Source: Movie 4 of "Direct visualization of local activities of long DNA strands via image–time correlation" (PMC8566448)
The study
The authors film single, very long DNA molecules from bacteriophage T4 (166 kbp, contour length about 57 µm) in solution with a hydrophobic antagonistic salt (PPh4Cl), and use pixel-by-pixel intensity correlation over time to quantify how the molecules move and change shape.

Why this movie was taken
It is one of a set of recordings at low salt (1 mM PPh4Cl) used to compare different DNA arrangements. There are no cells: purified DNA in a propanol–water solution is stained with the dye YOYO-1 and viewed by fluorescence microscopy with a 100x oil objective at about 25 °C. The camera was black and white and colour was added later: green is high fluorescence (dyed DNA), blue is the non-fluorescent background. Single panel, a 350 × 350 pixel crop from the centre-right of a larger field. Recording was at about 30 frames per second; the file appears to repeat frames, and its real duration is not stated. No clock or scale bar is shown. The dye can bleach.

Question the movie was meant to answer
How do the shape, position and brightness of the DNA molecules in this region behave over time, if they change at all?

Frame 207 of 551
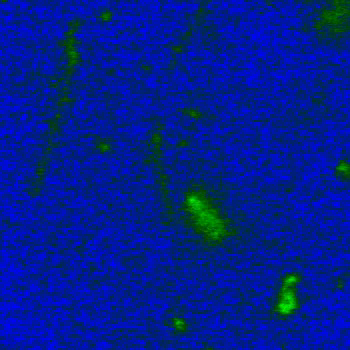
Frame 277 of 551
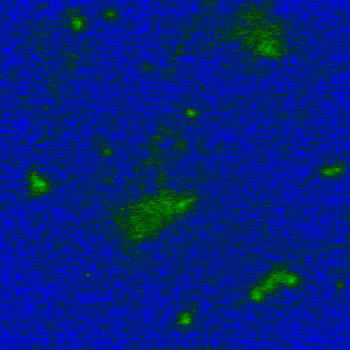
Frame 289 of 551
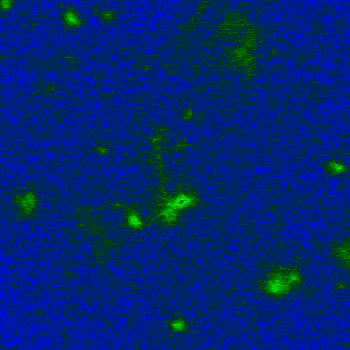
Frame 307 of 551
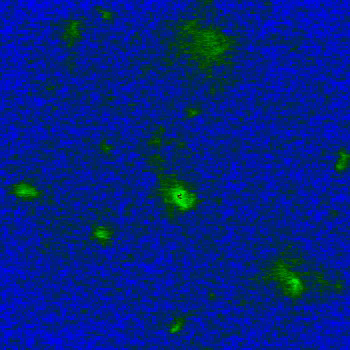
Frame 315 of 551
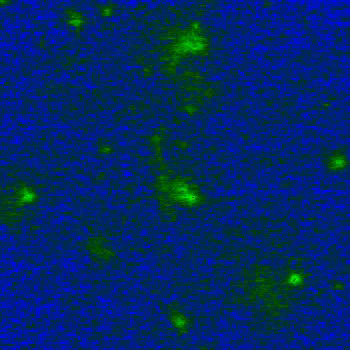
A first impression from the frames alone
A DNA strand held at both ends parts, and both halves recoil to compact bodies at their old ends. Seen: the strand is continuous but buckled at 221. By 236 it is gone, and one bright compact body sits near each former end. My notes place the gap at about 224 and the recoil within about nine frames. Established: a stretched flexible chain recoils entropically when cut, and YOYO-1 under illumination can cause double-strand breaks in T4 DNA (cited in my notes). Inference: this is a photoinduced break of a chain under tension. It offers a natural relaxation measurement, and an alternative to salt-driven condensation for strands that become globules.

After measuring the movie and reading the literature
A stretched DNA strand snaps and recoils
In this movie one surface-held, stretched viral DNA strand parts at one spot between two video frames and each piece shrinks back within about a second to a compact blob at its own end; why it parted was not tested.

Cause comes first because it is untested: no movie varies light, scavenger or salt-free conditions, so photodamage is an inference. What follows is one event on one strand in Movie 4, with similar events in 2 of 5 other movies opened.

A long DNA strand lies stretched on the left of the field for more than 200 frames. Its ends stay put, and its sideways wobble has a third quiet point about a quarter of the way down, where the bright upper arm meets the thin lower arm. It was held at three places, not two.

At frame 224 a gap opens at or just below that middle hold. Signal there falls from 17.7 +/- 3.5 to 3.5 and stays low. The lower piece then shortens toward the bottom anchor with a time constant of 5.9 +/- 0.3 frames, about 0.4 s if the file runs near 15 frames per second, as figure time axes imply. The upper piece shortens to the top anchor, less smoothly. The two bodies are the pieces themselves, followed frame by frame. Light is only roughly conserved: strip sums match just after the event (66.4k and 65.5k), but tracked disks recover about 57-77%. Repeats and red saturated pixels were looked for and not found. The bend at frame 221 is ordinary wobble.

In Movie 7 a strand opens in mid-strand at frame 150 and in Movie 2 another does so between frames 50 and 51; both sides retract each time. Movie 9 instead loses one end and retracts one way. Movies 1 and 3 could not be scored.

Loss of continuity followed by elastic recoil is the best account, about 70%. Freeing the middle hold alone would leave a chain spanning the ends. Two chains parting at a shared hold remain possible, about 25%, because here the gap is at the hold and the arms differ 2.2-fold in brightness. Dye, lamp and no listed antioxidant make photodamage plausible, about 50%, and PMC5561226 filmed YOYO-1-sensitised breaks in the same DNA. Against it, the strand dimmed only about 10% before parting.

The paper partly has this. Fig. 13D plots the same kind of event in Movie 7. For Movie 4, Fig. 8 and the captions mention only strands turning into globules; for this one strand, parting came first. That correction, with a recoil time, is all that is left as new.

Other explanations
1. Two molecules sharing the middle hold, parted by desorption rather than a cut (about 25%). For: the gap is at the hold; the upper arm is 2.2 times brighter per length. Against: both free ends must let go within a frame or so; two other movies part in mid-strand. Not excluded.
2. Salt-driven coil-to-globule collapse as the cause of the separation (under 5%). For: compact end state. Against: the strand keeps its full length for over 200 frames, a gap appears within one frame, each piece retracts from its free end. Salt may still keep the recoiled pieces compact; untested.
3. Newcomers replacing a fading strand (under 1%). For: incomplete recovery of light in the disks. Against: continuous retraction.
4. Bleaching, defocus, repeats or splice (under 1%). Against; neighbouring spots unchanged.
5. Purely mechanical rupture (about 3%). Against: tension on a wobbling chain should be far below backbone strength (established knowledge; force not measured).

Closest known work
Nearest opened: PMC8566448 (source), Fig. 13D. Same: a held T4 strand parting into two retracting pieces, same salt. Differs: called disconnection or detachment, no cause or kinetics; this Movie 4 strand is filed under globule formation.
Nearest for mechanism, opened: PMC5561226 (Noda, Ma, Yoshikawa and others, 2017). Same: real-time T4 DNA breakage with YOYO-1, Axiovert 135TV, shared author Yue Ma; two-step kinetics, slowed by DMSO. Differs: molecules in solution, 0.05 uM dye, 450-490 nm, 2-mercaptoethanol added, breakage time rather than recoil.
PMC6473708 (review, end-tethered relaxation): search result only, not opened.
Left as new: only that one Movie 4 strand reached its compact bodies by parting first, with a recoil time and a third hold.

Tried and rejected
Buckling at 221 as a precursor: within the earlier range. Seeing the break in the image-time correlation: my reconstruction was dominated by passing molecules and out-of-focus first frames, no clean step at 224. Deciding one chain or two from light: photometry too uneven. A single-pixel tip criterion gave false gaps on the intact strand, so the averaged 49-62 px measure is used. Upper recoil fit: too short and noisy. Movie 7 gap edges are clean only for frames 150-154 (82-111 widening to 53-135 px), then broken by a passing object. A preference of breaks for holds: 1 at a hold, 2 in mid-strand, no support. My earlier wider claim, that globule counts rise with illumination, is withdrawn as untested.

